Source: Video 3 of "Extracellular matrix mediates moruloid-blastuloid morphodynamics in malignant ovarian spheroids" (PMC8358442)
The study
The authors culture multicellular clusters from the malignant ascites (abdominal fluid) of patients with high-grade serous ovarian cancer, and from ovarian cancer cell lines, in suspension, and study their shape, internal organisation and extracellular matrix. They call solid clusters with a grape-like contour and no lumen "moruloid", and smooth-contoured clusters with a central lumen (cavity) "blastuloid".

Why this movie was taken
It belongs to the basic description of blastuloid spheroids over time; here they come from patient ascites, and companion movies show cell-line spheroids. It is a single-panel, label-free bright-field view with no fluorescent marker; no drug or enzyme treatment is mentioned. The paper says ascites samples also contain single cells and irregular clusters. Bright-field methods, described for cell-line spheroids, give 15 min intervals for 48 h on noble agar in defined medium; the 97 frames do not match that, so the timing here is uncertain. No clock or scale bar is visible in the two frames seen. The paper does not explain the slightly darker square at top left.

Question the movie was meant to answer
How do the size and shape of the spheroids and their lumens compare over the course of imaging?

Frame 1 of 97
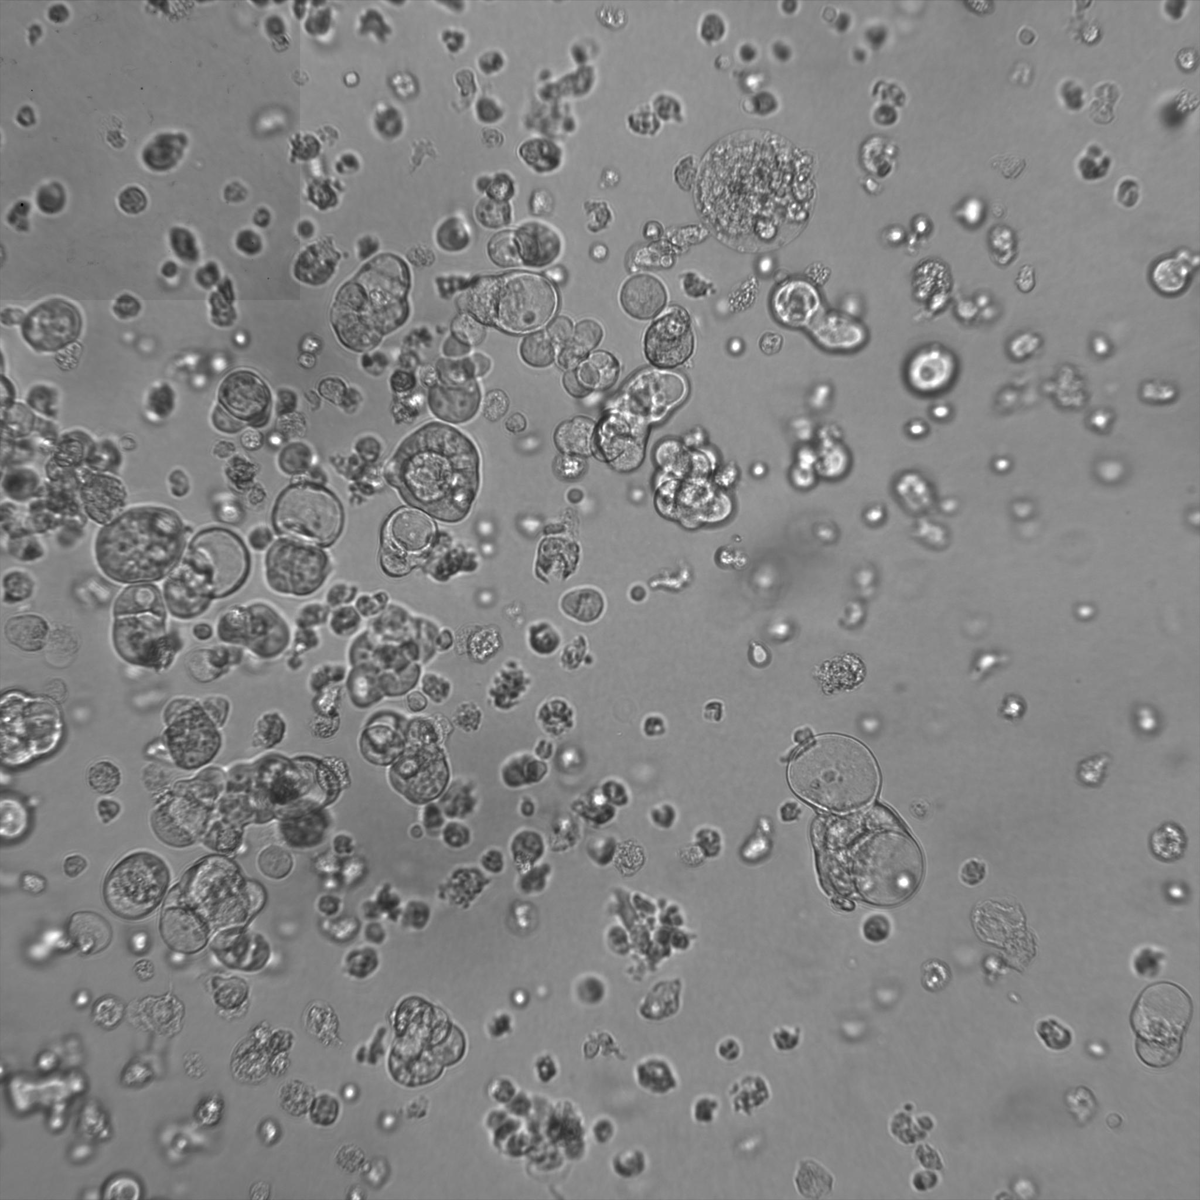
Ovarian cancer cells shed into the abdominal fluid survive without a substrate partly by clinging to one another, and such floating clusters can seed new sites on the peritoneum. In other epithelia, a lumen needs cells that are polarised and sealed by junctions; ions pumped inward draw water after them and inflate the cavity, while cell death can also clear space. Outside, adhesion, cortical tension and often a matrix coat resist that pressure and smooth the contour. The movie asks whether patient-derived hollow spheroids keep their size, shape and lumens over time, which tests how well fluid gain, leakage and wall tension balance.

At the start the ascites population is very mixed. Small single cells, some dark and granular and perhaps dying or of immune origin, lie among grape-like clumps whose bulging cells suggest little surface compaction. Other bodies are smooth and rounded, and several enclose clear, thin-walled compartments that look fluid-filled. One has a thick wall around a central space holding granular material, possibly shed cells or debris, and is a good blastuloid candidate. Without a membrane or polarity marker, some clear compartments could instead be giant vacuoles or swollen blebs. Many rounded bodies touch, but one frame cannot show whether they are fusing, separating or merely resting together.

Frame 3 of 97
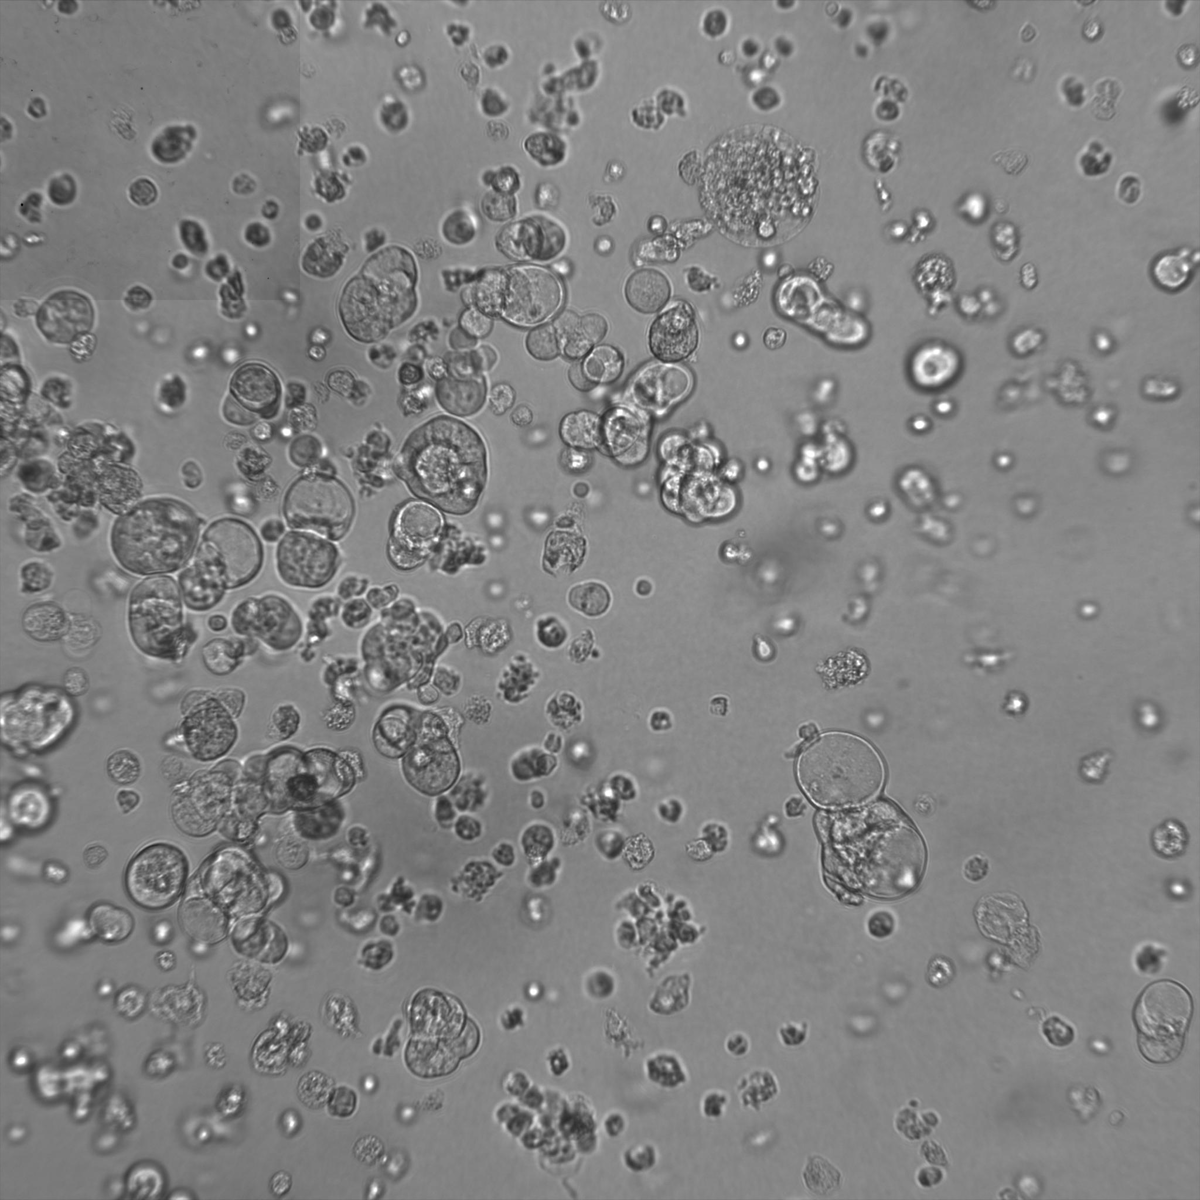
The hollow bodies mostly hold their volume over this short interval, while several clusters turn or rearrange. The thick-walled blastuloid candidate keeps its outline, its wall and its granular central space, so any fluid gain and leakage are close to balanced, or too slow to see yet. Neighbours on the crowded side shift together in one direction, and cells on the sparse side move much less. That pattern suggests passive drift in the medium rather than each cluster migrating.

Touching bodies, such as the clear sphere pressed flat against its granular partner, travel together, which fits adhesion but does not prove it. In a similar clear-over-granular pair on the crowded side, a small dome rises from the contact into the clear sphere and is low again one frame later, at unchanged outer size. A cell or bleb may be bulging into the fluid space. A lobed clump near the centre of the crowd now looks rounder, and an elongated neighbour shows its internal partition less clearly. Compaction could do this, but a cluster that rolls or changes focal depth would look much the same. Neither change is yet good evidence for fusion or for a moruloid becoming a blastuloid.

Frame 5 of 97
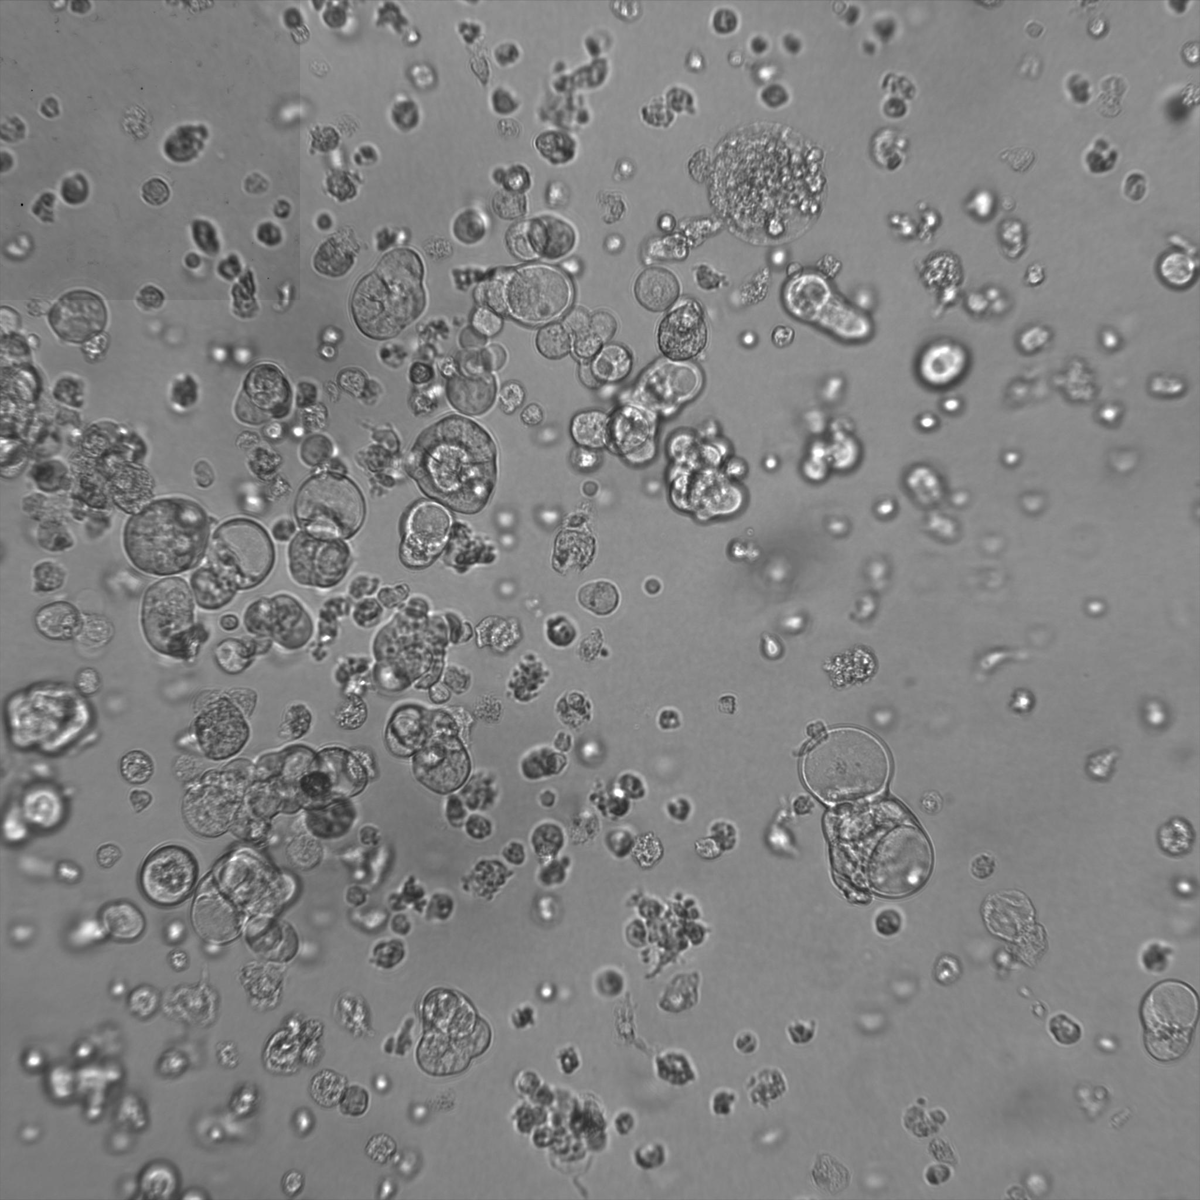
Some of the clear compartments are changing shape inside their host clusters while the thick-walled blastuloid candidate still holds its size, wall and granular core. In the crowded region, the granular body beneath a clear sphere gradually shows a rounded compartment of its own, without an obvious gain in overall size. Ion and water entry into a vacuole or small lumen could produce this, but so could the body rolling to expose a compartment that was already there. The larger clear sphere on the sparse side keeps its diameter and its flattened contact, while the compartment inside its granular partner becomes more sharply rounded, suggesting reshaping or a new viewing angle rather than swelling of the whole pair.

Adherent groups keep drifting together, again faster on the crowded side. The elongated two-part body near the upper clusters also loses part of its visible internal boundary; turning explains that at least as well as fusion.

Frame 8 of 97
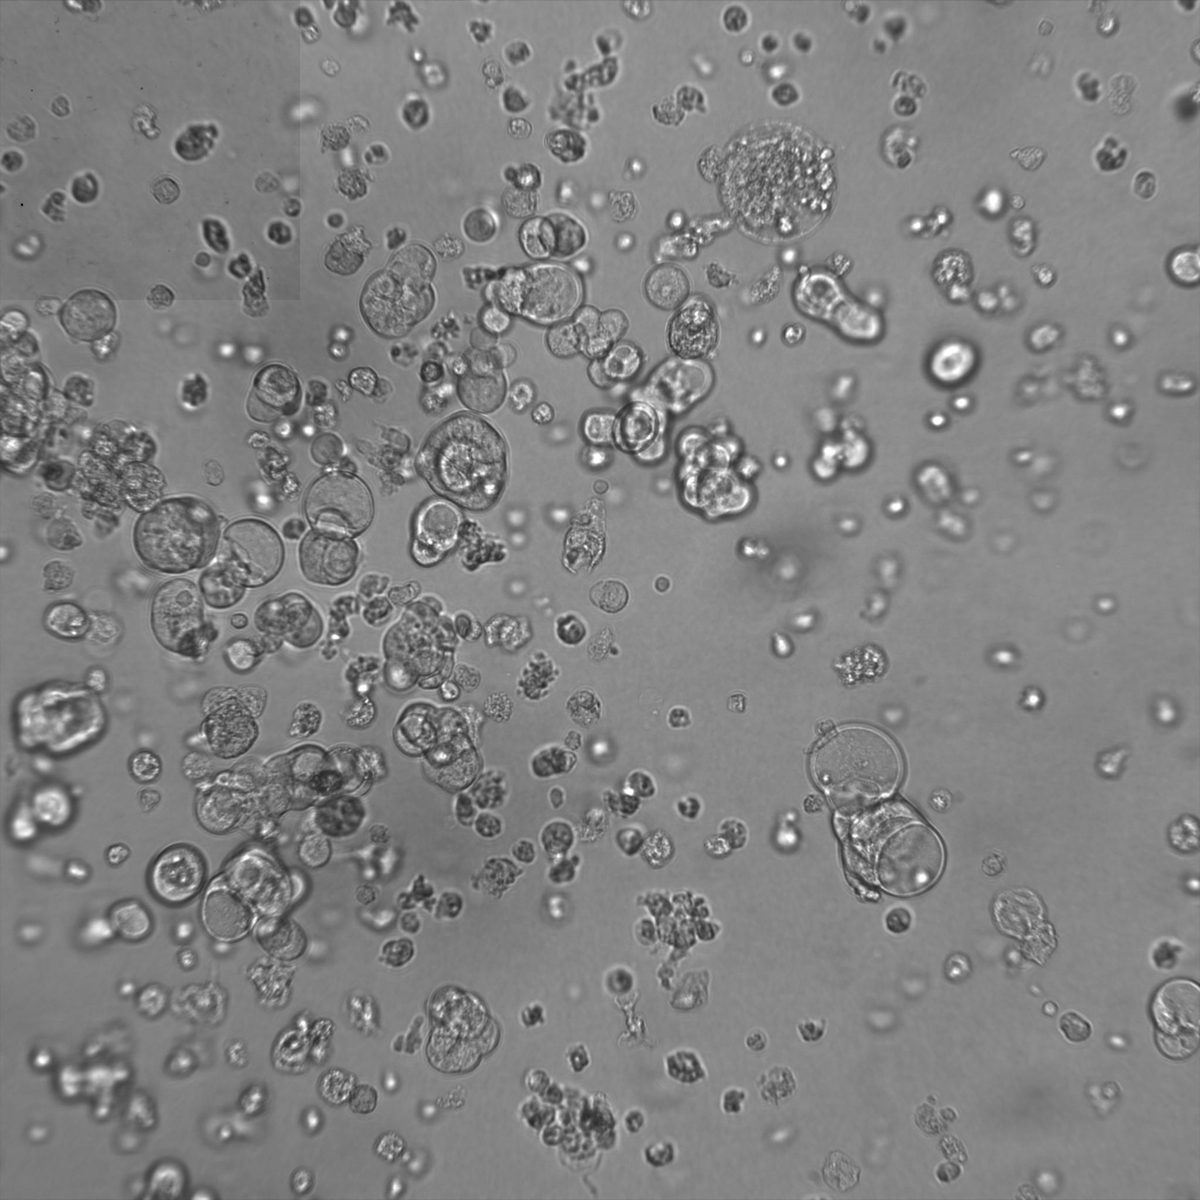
The cells in these clusters keep their contacts but shift against one another, with no clear net swelling. On the sparse side, the large clear sphere no longer meets its granular partner along a simple flat face: the junction looks curved and overlapping, with granular material at the sphere's lower pole. The pair is probably tilting or remodelling its adhesion. The slight broadening of the sphere is too small to show fluid gain.

The crowded-side granular body keeps its rounded compartment. At its contact with the clear sphere above, a pale dome bulges into the sphere's fluid and stands clearly by the end, while the sphere holds its diameter. A cell or membrane bleb could be protruding there, which would displace fluid rather than add it. The elongated body near the upper clusters now shows a distinct rounded lobe, which argues against fusion.

The thick-walled blastuloid candidate looks slightly rounder but keeps its wall and granular core. Both sides now shift by nearly the same distance, so the drift is bulk or stage movement, and the earlier faster crowded-side drift does not continue.

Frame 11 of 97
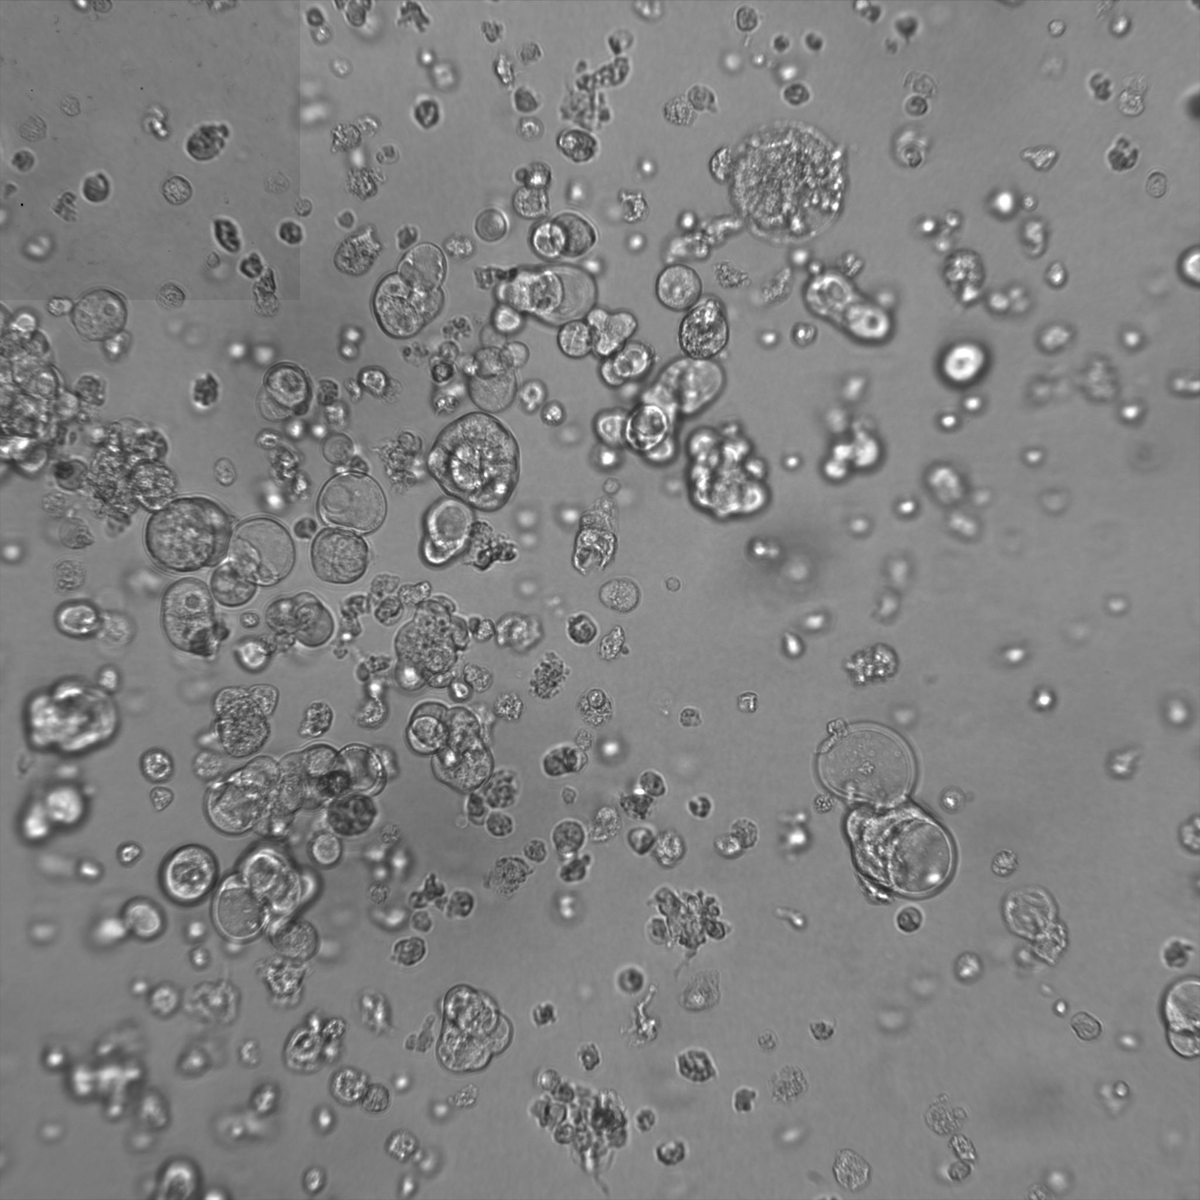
The hollow bodies are rearranging their contents without a clear gain in volume. On the crowded side, the pale dome inside the clear sphere flattens to a seam within one frame, rises again as a small bulge, and ends as a rounded inclusion within the sphere, whose diameter hardly changes. Repeated protrusion and retraction of a cell or bleb at this contact would explain it. Its granular partner loses the compartment seen earlier and looks more evenly granular at about the same size; collapse is possible, but the whole field is beginning to drift out of focus, which could hide it.

The elongated body near the upper clusters now displays a clear, rounded lobe that stands out beyond a notch beside its granular part, further against fusion. Bleb growth or inflow into the lobe could explain this better than focus, because the outline itself changes. On the sparse side, the clear sphere loses most of the granular material at its lower pole but stays attached at similar size, favouring tilt over fluid gain.

The thick-walled blastuloid candidate preserves its dimensions and wall. Its core looks more patchy, as expected from the changing focal plane. The whole population again shifts together, so this is not migration.

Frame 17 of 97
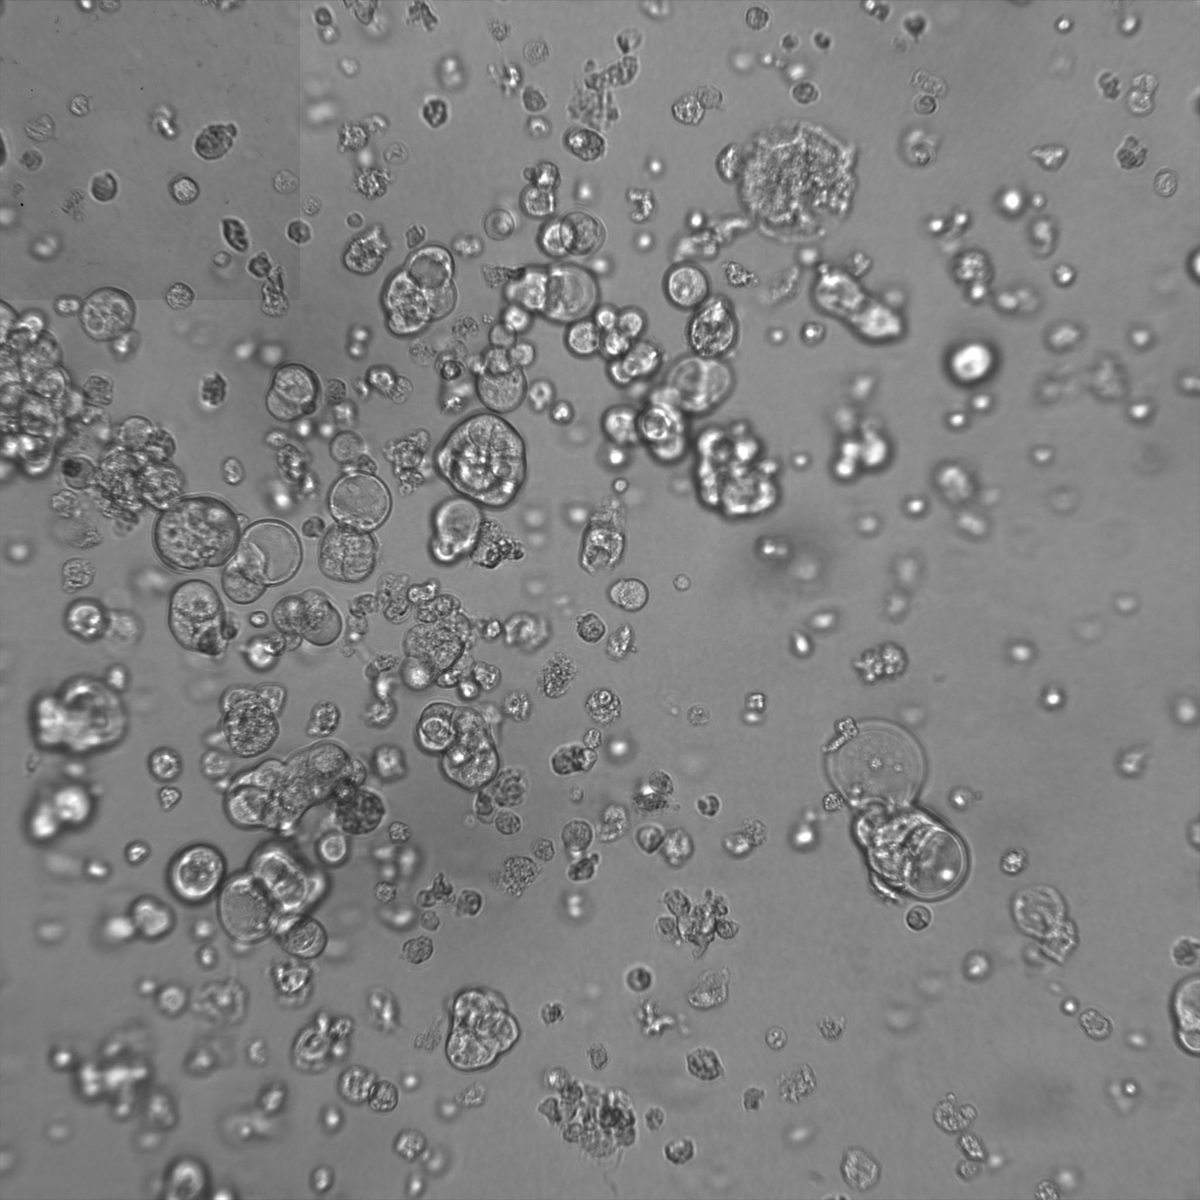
A pale rounded body in the lower crowded cluster contracts. Its free edge pulls in by roughly a fifth, mostly over two successive frames, while its neighbours keep their places and sizes. Escape of fluid from a cavity, cortical contraction, or both would explain this. In ovarian cell-line blastuloids, lumens lose labelled fluid when they collapse (PMC12590526), but no marker reports the route here. The crowded-side clear sphere also loses its inclusion and narrows by somewhat under a tenth, while its granular partner now shows partitions.

The thick-walled blastuloid candidate shows seams running inward where its granular centre had been, but its overall size holds, and a bright inclusion and a side bump stay in place, so it is not rolling. The whole field has drifted out of focus over these frames, so another plane through a persistent cavity is likelier than a closing lumen.

The two-part body near the upper clusters has a somewhat narrower clear lobe with a crescent inside, possibly from water loss. The large sparse-side sphere stays attached and does not shrink, so its envelope still retains fluid.

